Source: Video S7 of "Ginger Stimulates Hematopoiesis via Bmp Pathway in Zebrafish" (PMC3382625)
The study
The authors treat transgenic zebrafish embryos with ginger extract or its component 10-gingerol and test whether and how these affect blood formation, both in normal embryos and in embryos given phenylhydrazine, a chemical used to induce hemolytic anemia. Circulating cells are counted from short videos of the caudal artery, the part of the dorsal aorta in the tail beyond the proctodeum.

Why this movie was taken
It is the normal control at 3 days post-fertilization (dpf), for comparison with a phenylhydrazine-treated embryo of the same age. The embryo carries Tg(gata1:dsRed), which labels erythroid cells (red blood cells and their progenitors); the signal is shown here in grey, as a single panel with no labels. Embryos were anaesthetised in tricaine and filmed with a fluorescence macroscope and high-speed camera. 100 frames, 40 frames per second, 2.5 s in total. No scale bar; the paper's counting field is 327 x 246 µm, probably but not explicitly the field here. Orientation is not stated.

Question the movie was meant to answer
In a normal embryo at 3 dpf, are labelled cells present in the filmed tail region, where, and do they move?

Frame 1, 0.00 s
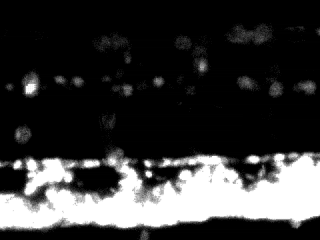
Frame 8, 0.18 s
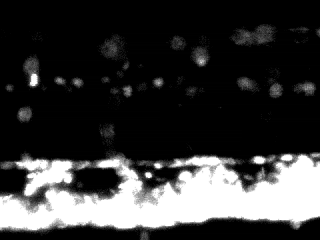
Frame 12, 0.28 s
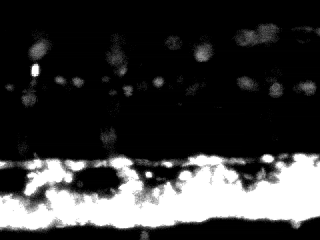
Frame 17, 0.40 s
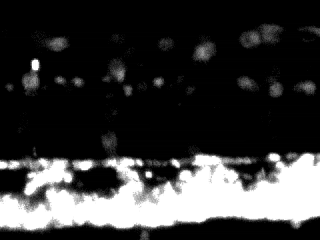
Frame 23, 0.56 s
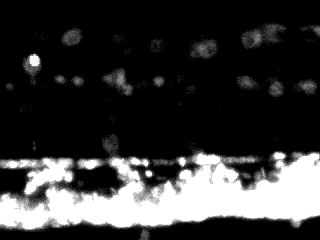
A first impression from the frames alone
A second class of circulating labelled body: small, dim and often slower than the round red cells. Seen: beside the large round, sometimes ring-like cells, at least three compact bodies, roughly a third to half their diameter and no brighter, descend the vein one after another (about 0.83-1.9 s, 0.9-1.3 s and 1.92-2.5 s). Similar slivers climb both arteries. In the vein the large leading cell falls clearly faster than the small bodies and catches them. Inference: a flattened disc seen edge-on should concentrate its signal and look brighter, and defocus should enlarge it, so small plus dim suggests less total dsRed. Zebrafish thrombocytes also express gata1, so thrombocytes or their precursors are candidates, as are red cell fragments or erythroid cells with little dsRed. The notes treated these as ordinary red cells or fixed spots. If they are not erythrocytes, dsRed counts would mix lineages, and fragments would matter for judging hemolysis.

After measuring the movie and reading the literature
Small faint blood bodies: real, cause unresolved
In a normal zebrafish tail three small, faint, slow labelled bodies really do travel beside three big round blood cells in one vein, but they use a different lane and their brightness changes on the way, so a separate kind of cell is not shown, although lanes and focus do not explain everything.

Does a normal 3 dpf embryo carry a second class of circulating dsRed body, small, dim and slow? What cannot be tested comes first: there is no depth information, no unclipped signal and no second marker, so neither the optical cause nor cell identity can be settled.

The small bodies are real. Three (A, B, D) descend the intersegmental vein on smooth tracks and slivers climb the arteries. All 33 of their size measurements are 21-51 pixels at half maximum, against 110 or more in 20 of 24 for three large cells. That split is the strongest evidence for the reader.

Slowness has another possible explanation. Three of three large cells enter from the left arch of the dorsal vessel and fall at 2.0-2.1 pixels per frame. Three of three small bodies use a right-hand lane at 0.8-1.0. The lanes cross in projection, though only one small body was followed below the crossing. One bright, intermediate-sized body, C, takes the small lane at about the same slow speed. So lane may set speed, but one body carries that argument. Left and right partner vessels would fit, and such vessels are joined dorsally; their depth here is my inference.

Dimness partly depends on position. Display brightness changes along the path in all three small vein bodies and in the one arterial sliver measured, which nearly vanishes at 80 and then exceeds 5,000. Two thirds of values are clipped to black and 15% to white, so 'small plus dim means less label' is unsafe.

Other results go against a purely optical reading. None of the four small bodies turned into a large round cell. C brightens while its half-maximum area hardly changes. In one lane at similar height, B, D and C differ more than tenfold. In S2, a normal 6 dpf embryo, one faint body stays faint in 14 of 14 measured frames beside a saturated cell, even at the same spot; frames 70-71 were obscured, so its identity across them is inferred. It is not slower than its neighbour.

Small faint bodies appear in two of two normal controls and not in the anaemic 3 dpf movie S8, where flow is uncertain.

The passages and two figures read in the paper count all labelled cells as erythroid and describe no such class. The nearest known result is that gata1 is active in young thrombocytes of adult fish. I conclude that the bodies are confirmed, a separate class is not demonstrated, and lanes, focus and clipping explain perhaps half the case. Unclipped volumetric imaging with cd41 would decide.

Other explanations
Erythroid cells that are smaller or carry little dsRed (about 25%). For: large cells also differ in one lane at y 104-107 (9,348, 16,442, 21,428); the S2 dim body. Against: no direct size or label measure.
Young thrombocytes or precursors with weak gata1:dsRed (about 15-20%). For: gata1 promoter is stronger in young than in mature adult thrombocytes (PMC3388482); small and dim; S2 body stays dim. Against: no marker; none seen in S8, though flow there is uncertain so this is weak.
Fragments (about 5-10%). For: thin slivers and tails in S2. Against: untreated embryos; may be stretched, edge-on or smeared cells.
Fixed spots or noise (under 2%). Against: tracks over 20-40 px. Fixed spots at y 80-90 do contaminate some values.
Slow because small: not excluded in the vein of S7, where lane and size are confounded. Against: C; and in S2 the dim body moves y 60 to 113 in 15 frames while its bright neighbour moves y 48 to 94, so it is not slower (1 of 1).

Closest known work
Nearest: PMC3388482 (opened by passages), thrombocyte review: gata1 promoter becomes weaker in mature and is stronger in young thrombocytes, in adult fish; lists cd41:EGFP with gata1:dsRed. Same: gata1-driven label in non-erythroid circulating cells. Differs: no small faint bodies filmed in tail vessels at 3 dpf in the passages read.
PMC9251365 (opened by passages): gata1:dsRed flow at 2-6 dpf, label treated as red cells; dorsal segments join ipsilateral and contralateral intersegmental vessels; aorta and cardinal vein overlap in 2D. Differs: no size or brightness class.
PMC5747476 (opened by passages): red cell fluxes in gata1:dsRed trunk vessels; no class seen.
PMC5054008 (opened by passages): zebrafish red cells elliptical, bend and deform. Differs: not brightness.
PMC8942222 (abstract opening only): young and mature thrombocyte transcriptomes.
Left as new: only the description of small faint bodies in normal 3-6 dpf tail movies; their identity is not shown.

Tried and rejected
Size and sum histograms across movies: main looks two-peaked but includes flickering fixed spots; S3 and S5 values are spot drift; S2 has one main peak with a low tail. Not used for classes. Total-fluorescence test not valid because of clipping. Automatic tracks jump where bodies merge (L3 after frame 70, D before 74 and after 94, L1 near the aorta); hand-seeded centroids used where possible. My earlier claim that C changes from large to compact was withdrawn: half-maximum area hardly changes. Searches on thrombocyte labelling gave no direct report. First script failed on a missing module.

